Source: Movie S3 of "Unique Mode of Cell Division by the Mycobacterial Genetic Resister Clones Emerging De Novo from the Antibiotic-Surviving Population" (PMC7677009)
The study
The authors keep liquid cultures of Mycobacterium smegmatis mc2 155 in rifampicin or moxifloxacin for up to 120 h, count colonies every 6 h, and use microscopy to study the cells that are present during the exposure.

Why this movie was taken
It is the live-cell imaging of the moxifloxacin (gyrase inhibitor) part of the study. Cells were taken at 54 h from a culture exposed to 10× the minimum bactericidal concentration (1.5 µg/ml; one figure legend instead says 3.75×) and placed on an agarose pad made with spent medium of the exposed culture, at 37°C. Single panel, differential interference contrast (DIC, grey), 100× magnification, Z-stacked; no fluorescent marker, so nucleoids and septa are not labelled. Images about every 10 min; the printed clock runs from 00:00 to 05:22, read as hours:minutes. Scale bar 5 µm.

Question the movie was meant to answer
Do cells from the antibiotic-exposed culture grow, change shape or divide over the hours filmed, and if so where along the cell and when?

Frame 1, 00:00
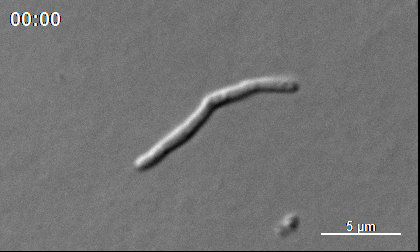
This Mycobacterium smegmatis rod has probably kept growing while failing to divide: it runs about 12 µm along its curve, whereas drug-free cells of this species are usually around 3–7 µm. Mycobacteria insert new wall near their poles, the old pole usually growing faster. They divide by building an FtsZ-guided septum near midcell, then breaking the outer wall layers, often with a sudden snap into a V. Moxifloxacin traps gyrase on cut DNA; the resulting breaks can induce the SOS response, which in many bacteria holds back division while elongation continues. That would explain this length, though one frame cannot show when the cell elongated.

The cell is still a continuous, smooth-sided rod of fairly even width, with no sign of lysis, but an intact envelope does not prove viability. It bends sharply close to its midpoint and more gently in one arm, whose far end looks grainier. The midpoint kink could mark a septum, or two sisters still joined, or simply a bent wall; DIC without a membrane or DNA label cannot decide.

On spent medium from the exposed culture, drug may well persist. The movie now tests whether this filament can extend, and whether it splits at the kink, nearer a pole, or at several sites.

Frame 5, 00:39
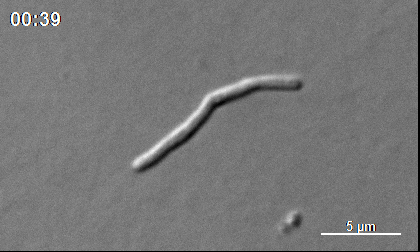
The filament is elongating, so this cell is metabolically active after 54 h in moxifloxacin: over 39 min it gains about 0.45 µm, 4% of its length. The gain builds up gradually, and both tips move away from the midpoint kink by similar small amounts while the kink and the gentler bend in one arm keep about the same spacing. That fits wall insertion near both poles, though the changes are too small to tell a faster old pole from a slower new one.

Together the poles add about 0.7 µm per hour. Drug-free poles of this species, in other work, extend about 0.6 µm per hour in their fast phase and 0.15 when newly formed (PMC6978421), so these tips are not close to arrest. At this constant pace doubling would still take about 17 h, partly because only two poles serve such a long cell. Residual drug and exhausted medium could both hold the rate down.

Division has not visibly advanced: the kink holds its angle, and no constriction or V-snap appears. An internal septum remains possible. The graininess noted earlier at one end comes and goes, so it is probably focus rather than a lasting difference in the cytoplasm.

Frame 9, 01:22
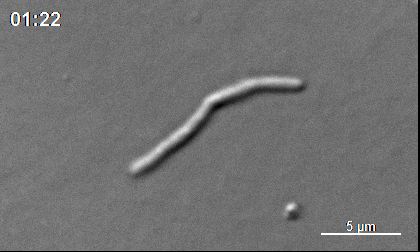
The filament keeps elongating at a steady pace without visibly dividing. It gains about another 0.4 µm in 43 min, 3-4% of its length, matching the earlier rate of 0.6-0.7 µm per hour. Both tips have again moved outward by similar amounts, while the bends between them stay in place. Continued polar wall insertion remains the simplest reading, and steady extension for over an hour makes a brief swelling of the cell after transfer to the pad less likely.

The cell body shows no new constriction, bulge or branch, and the two arms keep their angle at the midpoint kink. Wall synthesis therefore continues while separation, at least, does not. A DNA-damage checkpoint could explain this: in M. smegmatis treated with other DNA-damaging agents, FtsZ stays at the division site but the activator SepIVA leaves it and division is inhibited (PMC13712929). A finished septum whose outer wall has not yet broken would look the same. With nucleoids and septa unlabelled, the movie cannot yet separate these. The growth rate also cannot show whether the drug still acts or nutrients are limiting.

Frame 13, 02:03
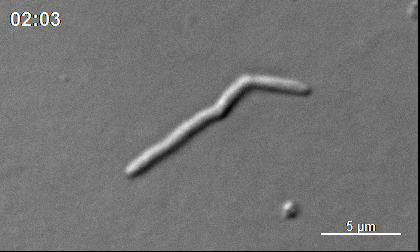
The filament changes shape abruptly between 01:42 and 01:52, at a pace far too fast for growth, so stored mechanical stress has probably been released. The midpoint kink reverses direction at about the same sharpness, roughly 25° each way, while the gentle bend about 4 µm from the nearer pole tightens from about 20° into an elbow of about 50°. One tip stays put and the tip beyond the elbow shifts by only about 0.4 µm; by 02:03 the new shape has held.

In M. smegmatis, sisters snap within about 10 ms when the outer wall tears over a finished septum (PMC4999543). The reversed kink is therefore a plausible new hinge, and the elbow is a second candidate, but neither shows a gap or clear cleft. Length rises by only about 0.2 µm across the step, close to ordinary growth, so no joint has visibly opened. A whole cell that rolled or buckled while elongating between poles held by the agarose could look similar, so division is not established. The reversal makes a rigid, permanently bent wall at the midpoint less likely than I allowed earlier.

Elongation continues, by about 0.7 µm since 01:22 or roughly 1 µm per hour, somewhat faster than before, though the re-bending makes length less certain.

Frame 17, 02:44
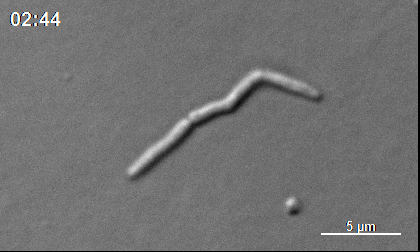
The filament shows its first convincing sign of division: between 02:03 and 02:13 a narrow cleft appears about 5 µm from the pole farther from the elbow, roughly a third of the way along. It persists and becomes clearer by 02:44, with a small offset and an angle of nearly 20° between the two sides. Such rapid appearance fits outer wall tearing over an already completed septum. The parts stay almost end to end, as also happens in drug-free M. smegmatis, where a fast 'straight' separation becomes commoner under physical confinement (PMC4999543). DIC cannot show whether the cytoplasms are separate.

The midpoint kink and the elbow, which I had proposed as possible hinges, show no comparable cleft. If the cleft is a division site, it would release a daughter of ordinary length and leave a filament of about 9 µm. Division would then no longer be fully blocked, perhaps because DNA in that part was repaired and segregated.

Total length rises by about 0.9 µm, nearly all in the arm carrying the cleft, while kink-to-elbow spacing barely changes. Half of that comes in the single interval in which the cleft opens, several times too fast for polar growth. The two freed septal walls probably bulge into rounded ends there. Afterwards elongation runs at about 1 µm per hour, little changed.

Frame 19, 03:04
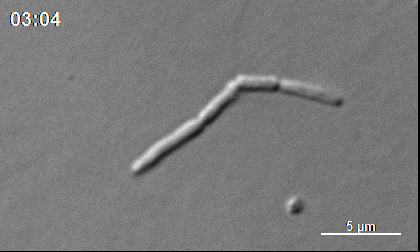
The filament has most likely opened a second division site and perhaps a third in one step, so the divisions that had been held back are now being released at several places. Between 02:44 and 02:54 a cleft with an offset appears about 4 µm from the pole on the elbow side, and it is clearer by 03:04. Segment lengths place it at the former elbow, which has almost straightened. The elbow was therefore probably a hinge over a septum, and my forecast of an undivided 9 µm remainder now looks wrong.

The midpoint kink flips direction again in the same interval, swinging through about 60°, and now carries a small step. The stretch between the first cleft and the kink becomes about 0.6 µm longer, nearly the whole filament's gain in that interval and far too fast for growth. A septum tearing at the kink, with new ends rounding out, would do this, although no clear cleft is open there and shifted bending could contribute. In Streptomyces hyphae several septa can likewise snap together as tension builds (PMC4999543). The first cleft persists, and the parts stay end to end.

The two end pieces are about 5 and 4 µm, ordinary daughter sizes, with about 6 µm between them. Total length rises by about 0.75 µm over these 20 min, mostly in that one step. Whether each piece holds an intact chromosome remains unknown.

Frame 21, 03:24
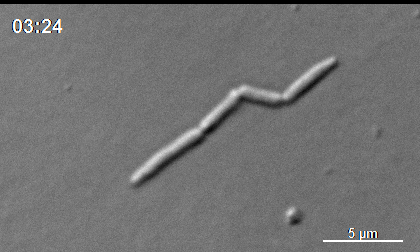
The terminal cell on the former elbow side has snapped around its joint, the strongest evidence yet that this is a real division site. The chain barely changes shape until 03:14. By 03:24 the roughly 4 µm end piece has swung about 50° as a straight rod, turning a nearly straight junction into a V bent by about 45°. Growth cannot reorient a cell that fast. In M. smegmatis the outer wall tears unevenly and the sisters pivot on a remaining hinge (PMC4999543); that is probably happening here, since the pieces still touch at the corner. The cleft was already visible half an hour earlier, so this may be a late release at a joint that first parted nearly straight. The other segments and nearby particles keep their arrangement, so a general pad shift is unlikely, though a local rearrangement could contribute.

The first division cleft is slightly more distinct but its pieces stay nearly end to end. The midpoint kink sharpens by about 10° and its small step persists, keeping a third septum plausible without showing separation. Total length rises by about 0.6 µm in 20 min, more than half of it in the interval of the pivot, when joint opening makes growth hard to isolate. The grainy look I attributed to focus may partly reflect the end piece's orientation to the DIC shear.

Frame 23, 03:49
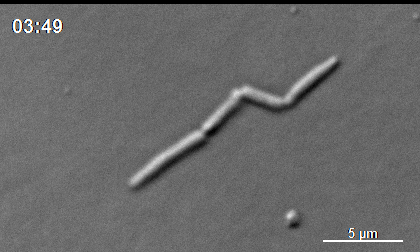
The chain keeps its four segments linked after the snap and goes on elongating. Total length rises by nearly 0.5 µm in 25 min, about 3%, with the larger share in the snapped end cell; most of it comes before 03:39, so further loosening of the joint may contribute. The snapped cell does not swing back. Its V instead tightens slightly, from about 45° to just over 50° of bend, as expected if the outer wall has torn and the joint still yields. Its notch looks smoother now, though, so the pieces remain attached and their separation is less obvious than at the snap.

The first division cleft deepens, with a clearer offset between the two cell ends, so that pair is probably still coming apart. At the midpoint kink, which also tightens by a few degrees, the faint step has become two small shoulders with a shallow notch between them. This strengthens the case for a third septum, which would divide the middle into pieces of about 3.4 and 2.6 µm, but no gap is open.

The piece between kink and V loses contrast at 03:39 and recovers by 03:49. The end cell was about as dim when it lay at the same orientation before the snap, so orientation plus a small focus or tilt change explains this better than lysis.

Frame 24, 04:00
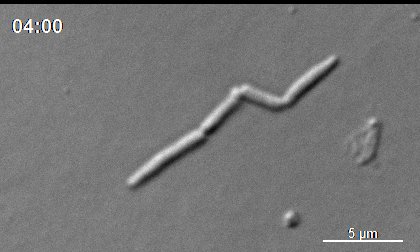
The chain keeps its arrangement over these 11 min with no new snap, and its segments show no sign of having stopped growing. The small movement of both outer tips is mostly shared by the nearby particles, so it is drift. Elongation measured along the chain is only about 0.1 µm. That is what 0.6-0.7 µm per hour, the pace at the start of the movie, would give, but one such short interval is near the limit of what can be seen.

The midpoint kink shows the only possible progress: its two shoulders look slightly more distinct, with a somewhat clearer notch between them. Two new cell ends rounding up on either side of a septum would look like this, but the gain is close to focus variation and no gap has opened. The first division cleft persists with its offset, and the snapped terminal cell keeps its V to within a few degrees, as expected if the torn wall does not reseal.

The wrinkled material that appears away from the chain probably drifted in or came into focus. All four segments keep their outline and contrast, so it is unlikely to have come from lysis here.

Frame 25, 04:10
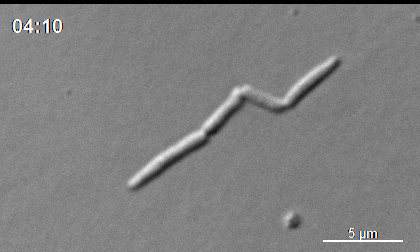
The linked cells are elongating steadily: no joint opens and no segment snaps, and the chain gains about 0.1 µm in 10 min, the same as in the previous interval. The two intervals together give roughly 0.6 µm per hour, so growth has not paused.

The chain folds a little as it grows. Since the snap at 03:24 the V has tightened from about 45° to 60° and the midpoint kink from about 50° to 65°, as the piece between them turns like a link in a concertina. Growth of cells whose far ends are held by the agarose would push on the joints this way, and it shows that both yield more easily than the cell bodies.

The piece between kink and V loses contrast again, as it did at 03:39, while its neighbours stay crisp. It keeps its width and outline and recovered last time, and it now lies closer to the DIC shear direction, where contrast is lowest and small focus changes matter most; that is likelier than lysis. Its recurrence still makes it worth watching for leakage.

The first cleft and the shoulders at the kink persist without widening. The wrinkled material has gone, supporting passing debris.

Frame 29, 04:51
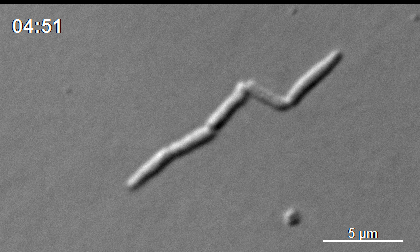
The end piece next to the first cleft has probably gained a new hinge of its own, so another division may be starting inside a cell already set apart by a cleft. This piece is nearly straight until 04:30, starts to bend at 04:41, and by 04:51 has an angular bend of about 15-20° near its middle. The bend would split its roughly 6 µm into halves of about 3 µm. No cleft is open, so buckling as it elongates against the agarose remains possible; the elbow, however, showed a bend before its cleft appeared.

Total elongation is about 0.6 µm, mostly in this piece, although the wider offset at the first cleft adds uncertainty. That offset suggests this pair is still separating. The chain also goes on folding: the V tightens from about 60° to nearly 70° and the midpoint kink from about 65° to 70°. The new bend appears during the same folding, which keeps compression by growth a serious alternative to a septum.

The piece between kink and V recovers contrast by 04:30, fades strongly at 04:41 and only partly returns. Such reversals still favour orientation and focus over lysis, but its low contrast leaves its condition uncertain.

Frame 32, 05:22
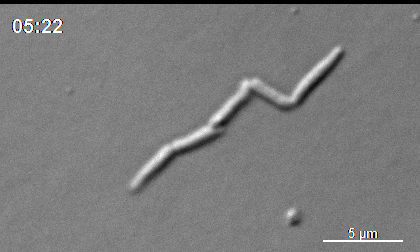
The two cells at the first division cleft are now sliding past each other, the clearest sign that they have separated. From 05:01 the new end of the long terminal cell protrudes beside its neighbour, and by 05:12 a tapered tip overlaps it by roughly 0.5 µm. New-pole growth and pushing within the confined chain probably both contribute. This terminal cell gains about 0.4-0.5 µm, and its midcell bend sharpens to about 25° without a cleft, so a further septum remains a guess.

The piece between kink and V almost vanishes at 05:01, then regains a full outline by 05:12, as the overall focus shifts, so leakage is unlikely. It has stayed near 2.6 µm since its two ends became visible, however, so nothing shows that it grows. The V, now bent by about 70°, looks smooth and still joined, and the kink keeps its notch without a gap.

Over 5.4 h this antibiotic-exposed filament has elongated by nearly half and divided at one clear site and probably a second, with the kink a plausible third. Whether the daughters will keep multiplying is unknown.

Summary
This mycobacterial filament kept its wall synthesis going and, after a delay, resumed cell separation. It began about 12 µm long, probably because moxifloxacin-induced DNA damage had held back division while elongation continued. Until 01:42 it lengthened at both ends at a steady 0.7 µm per hour without separating. An abrupt re-bending between 01:42 and 01:52 probably released stored wall stress, with no jump in length.

By 02:13 a cleft opened about 5 µm from one pole, and by 02:54 another opened about 4 µm from the other pole while the midpoint kink flipped by about 60°. Length jumped by about 0.5 and 0.6 µm in those two intervals, several times faster than growth, probably as freed septal walls rounded into new ends. At 03:24 the second end piece swung into a V, as expected if outer wall tears over a finished septum. Elongation then continued at about 0.6-0.8 µm per hour, close to the starting pace, and the chain folded like a concertina: the V tightened from about 45° to 70° and the kink from about 50° to 70°. By 05:12 the cells at the first cleft overlapped, their tips sliding past each other. The segments then summed to roughly 17 µm, a gain of 40–50%.

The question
For this cell, the movie clearly shows growth, shape change and division. Growth is visible from 00:39 onward. Division is clear at the first cleft, from 02:13 and confirmed by overlapping ends at 05:12–05:22, and probable at the former elbow, from 02:54 with the snap at 03:24. Both sites lie away from the original midpoint. The midpoint kink is a plausible third site, with its flip at 02:54, its step and its later notch, but no gap opened. A new septum in the long end cell, bending from 04:41, is unproven, because compression by the growing chain could bend it.

For the culture, the answer is only partial. This is one cell, without septum or DNA labels, and nothing here shows how common it is, whether the septa predate filming, or whether its daughters remain viable.

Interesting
1. Growth is uneven. From its opening at 02:13 the long end cell grew from about 5 to 6.6 µm and the other end piece from about 3.9 to 4.7 µm, roughly a twofold difference, while the piece between kink and V stayed near 2.6 µm and its neighbour near 3.4 µm after 03:04. New M. smegmatis poles normally lag about 3 h before fast growth (PMC6978421), so inner pieces bounded only by new ends may simply not have had time; missing or damaged chromosomes could also explain it. I am fairly confident of the difference, not the cause. Longer filming, pulse-labelling with fluorescent D-amino acids and a nucleoid marker would test it.

2. The sharp elbow formed an hour before its cleft opened. In drug-free M. smegmatis a septal spot forms about 160 min before visible separation (PMC3438161), so on that timing division at the first two clefts would have begun around or before the start of filming. One apparent filament could already be several cells, or hold division machinery stalled by DNA damage, as FtsZ stays in place while SepIVA leaves (PMC13712929). This is moderately likely. A membrane dye, FtsZ and SepIVA fusions and photobleaching of a cytoplasmic protein across the joints would test it.

3. Growth and division occur on spent medium that may still contain drug. In the same study a rifampicin-exposed filament of similar starting length elongated about three times faster, at roughly 2.3 µm per hour, so this cell may still be restrained, though drug, age and medium all differ. Drug loss, tolerance or a resistance mutation could explain its growth, and the movie cannot rank them. Assaying the drug in the pad, then recovering the daughters for MIC testing and gyrA/gyrB sequencing, would separate them.

